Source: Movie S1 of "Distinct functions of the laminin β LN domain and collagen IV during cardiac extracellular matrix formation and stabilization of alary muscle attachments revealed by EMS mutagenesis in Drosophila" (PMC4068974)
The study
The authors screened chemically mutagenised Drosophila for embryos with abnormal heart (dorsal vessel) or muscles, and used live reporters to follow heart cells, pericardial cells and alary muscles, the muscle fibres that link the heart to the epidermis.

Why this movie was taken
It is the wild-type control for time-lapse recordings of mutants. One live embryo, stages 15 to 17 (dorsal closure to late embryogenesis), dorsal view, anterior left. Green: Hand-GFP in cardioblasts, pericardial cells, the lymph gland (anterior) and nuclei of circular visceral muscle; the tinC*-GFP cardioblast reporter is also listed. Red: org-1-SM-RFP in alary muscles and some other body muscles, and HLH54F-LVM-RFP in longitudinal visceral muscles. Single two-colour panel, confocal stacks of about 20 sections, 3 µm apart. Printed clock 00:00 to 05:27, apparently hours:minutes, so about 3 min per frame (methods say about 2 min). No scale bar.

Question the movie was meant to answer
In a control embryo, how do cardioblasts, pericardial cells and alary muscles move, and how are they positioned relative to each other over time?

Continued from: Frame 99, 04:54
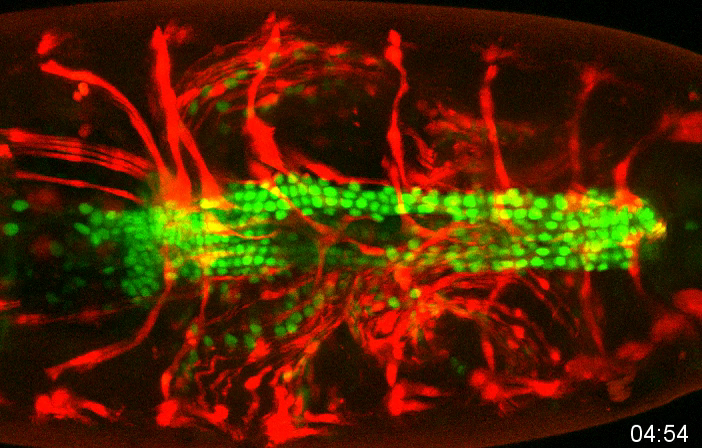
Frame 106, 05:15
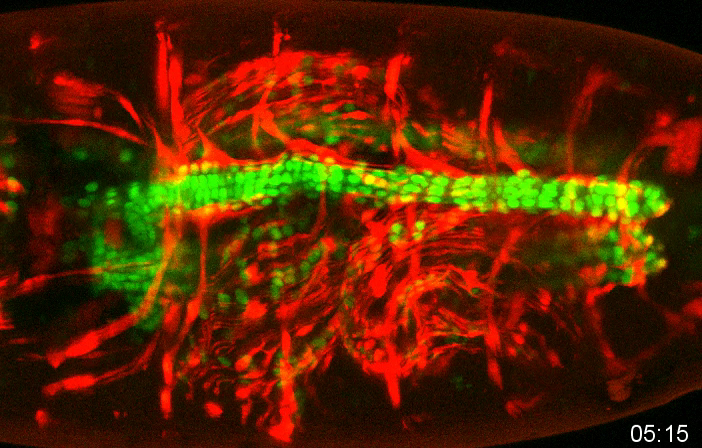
The heart is now thrown about more violently, yet it still moves as one tube. After the 04:54 excursion it bows again at 04:57 and lies nearly straight by 05:00, then is recorded roughly three to four heart widths apart mid-heart at 05:06 and 05:12. It is a single paired tube again at 05:09 and along most of its length by 05:15, so even these swings do not visibly split it. The posterior tip also appears twice, faintly at 04:57 and clearly at 05:03, 05:12 and 05:15, almost certainly the same end caught at other positions: the tip can swing widely too, and is a less fixed anchor than earlier swings implied.

Alary muscles stretch across the gap at 05:06 and 05:12, and the mid-heart foot then regains its triangular shape with its tailward branch, so its attachment persists.

Body-wall muscles brighten first along one edge, then along the other at 05:12, while the visceral fibres smear. Growing muscle twitches are probably the main driver; in other work, brief muscle twitches begin at stage 16 and uncoordinated nerve-driven bursts follow before coordinated waves (PMC3631234).

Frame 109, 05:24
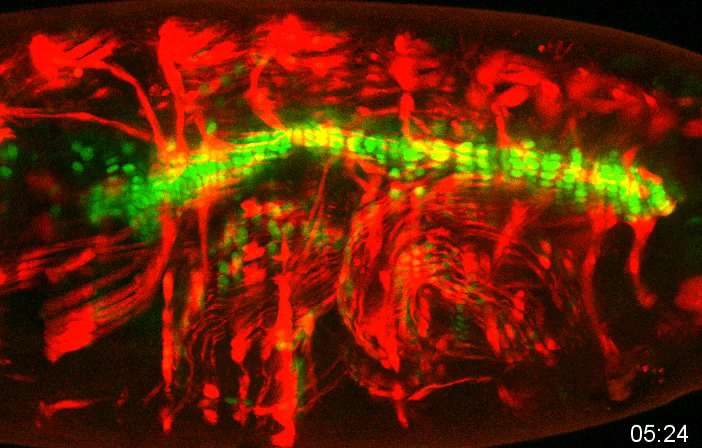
The heart is pulled sideways again but stays a single tube. It splits into two images along the mid-heart at 05:18, probably from movement during the stack, then is one paired tube by 05:21 and bows about one heart width further by 05:24. The posterior tip is sharp and single at 05:18 and 05:24, but at 05:21 a faint second image of it lies more than a heart width to one side, so it too was swinging. Between 05:21 and 05:24 the tip shifts about half as far as the mid-heart, and so resists the pull without being fixed.

Body-wall muscles brighten along the opposite edge at 05:18, then as thick bundles in several segments on the approached side by 05:24. A simple roll should hide these, so segmental contraction, perhaps with a depth shift, is the likelier driver.

Alary spans on the approached side shorten and bend. Across the heart, the mid-heart foot still reaches the cardioblasts beside a dark gap. RFP overlapping the cardioblasts probably reflects tilting or movement.

Visceral arcs compress on the approached side and fan out opposite, so the midgut still deforms with the heart.

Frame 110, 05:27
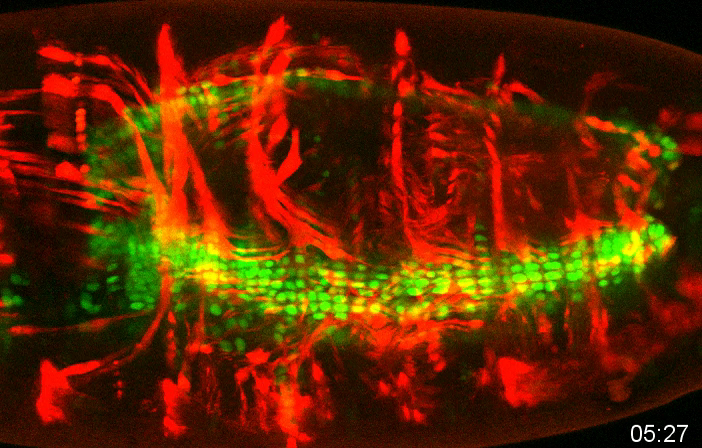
The heart is thrown across the midline in its largest swing yet, from the flank it occupied at 05:24 to well past centre on the other side. Mid-heart cardioblasts end about four heart widths from their 05:24 position. A dim, incomplete copy with its own posterior tip lies still farther out along the starting flank, about five heart widths from the main one, and is almost certainly the same heart caught at another moment in the stack, probably before it crossed. The extra rows mid-heart are probably further motion, since ordered pairs remain visible posteriorly. The tip's two images lie about two heart widths apart, so it is no fixed anchor.

Alary muscles on the trailing side are pulled to roughly twice their 05:24 span mid-heart, with outer ends nearly in place. Their feet draw out tailward but still reach the heart; the detached-looking spur is probably a displaced image.

Body-wall bundles fade on the trailing side as one brightens opposite, consistent with alternating muscle contraction plus some roll. The control therefore ends with a mobile, tethered heart; neither lumen nor heartbeat is demonstrated.

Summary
The Drosophila heart forms from two cardioblast rows that join at the dorsal midline, flanked by pericardial cells and tethered to the body wall by alary muscles. At 00:00 the rows were continuous files around a wide opening, and alary muscles already ran from beside them. The opening narrowed by about 40% by 00:42. Closure then proceeded from both ends, leaving an anterior-middle gap at 01:24 that became a thin seam by about 02:24. Meanwhile alary muscles lengthened, their anterior outer ends slid headward, their feet broadened and processes linked neighbouring feet. Almost as soon as it closed, from about 02:24–02:36, the heart began to swing sideways, with calmer spells around 03:54–04:00 and, held in a bow, 04:12–04:21. Until about 04:50 it mostly bowed toward one flank and recoiled to the midline, crossing clearly past it only at 02:42 and, modestly, 04:06. It bent most mid-heart and usually least at the posterior tip. The rows stayed paired and traceable alary feet stayed with them. Extra rows, as at 03:15, were almost certainly the same heart recorded at several positions. Swings grew strongest between 04:54 and 05:27, when the tip swung too. Gut movement accompanied many swings, and body-wall muscles brightened in pulses from 03:00 onward, growing late; twitches are the likely driver, but the pulses did not track swing direction consistently. Neither lumen nor heartbeat was demonstrated.

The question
The movie answers this partly. It shows clearly that cardioblasts converge as ordered files (00:00–02:24) and stay paired through later swings (02:48, 04:12). Alary muscles contact the heart region before closure; their inner ends follow the heart while their outer ends move less sideways, although the anterior ones slide headward from the start. Feet remain at the heart's flank through large displacements (04:27, 05:27), unlike the study's laminin B1 mutant movies, in which posterior alary muscles come away and pull pericardial cells with them. The foremost thin strands may be thoracic alary-related muscles, which attach to the gut (PMC10822924). Pericardial cells keep pace beside the cardioblasts, but this is less certain: they share the Hand-GFP reporter and were identified mainly by position and dimness. Once swinging starts, motion during stacks blurs exact positions, and projected views cannot establish depth or molecular attachment. With one embryo, variation is unknown.

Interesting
First, the mid-heart alary foot changes from a triangle to a thick tailward branch (03:48, 04:06), which thins or flattens when its span shortens (04:12, 04:45). The contact may remodel under load. I am moderately sure of the shape change but unsure of remodelling; laser-cutting the outer strand, with a membrane and integrin reporter, would test it.

Second, alary spans reach roughly twice their length at 05:27 without visible detachment, so they may act as compliant tethers protecting the heart; in crawling larvae these muscles are extremely deformable (PMC10822924). I am fairly confident of the stretch, despite motion, but not of protection. Cutting individual alary muscles and measuring heart displacement, or silencing body-wall muscle activity with calcium imaging, would separate passive stretch from contraction.

Third, cardioblast nuclei narrow and crowd along the closing arcs around 02:03, lying closer together than in the already paired posterior rows. The rows may take up excess length by cell packing as they straighten. My confidence is low to moderate; fast light-sheet tracking with a membrane marker would distinguish packing from tilting, a regional difference or cell loss.

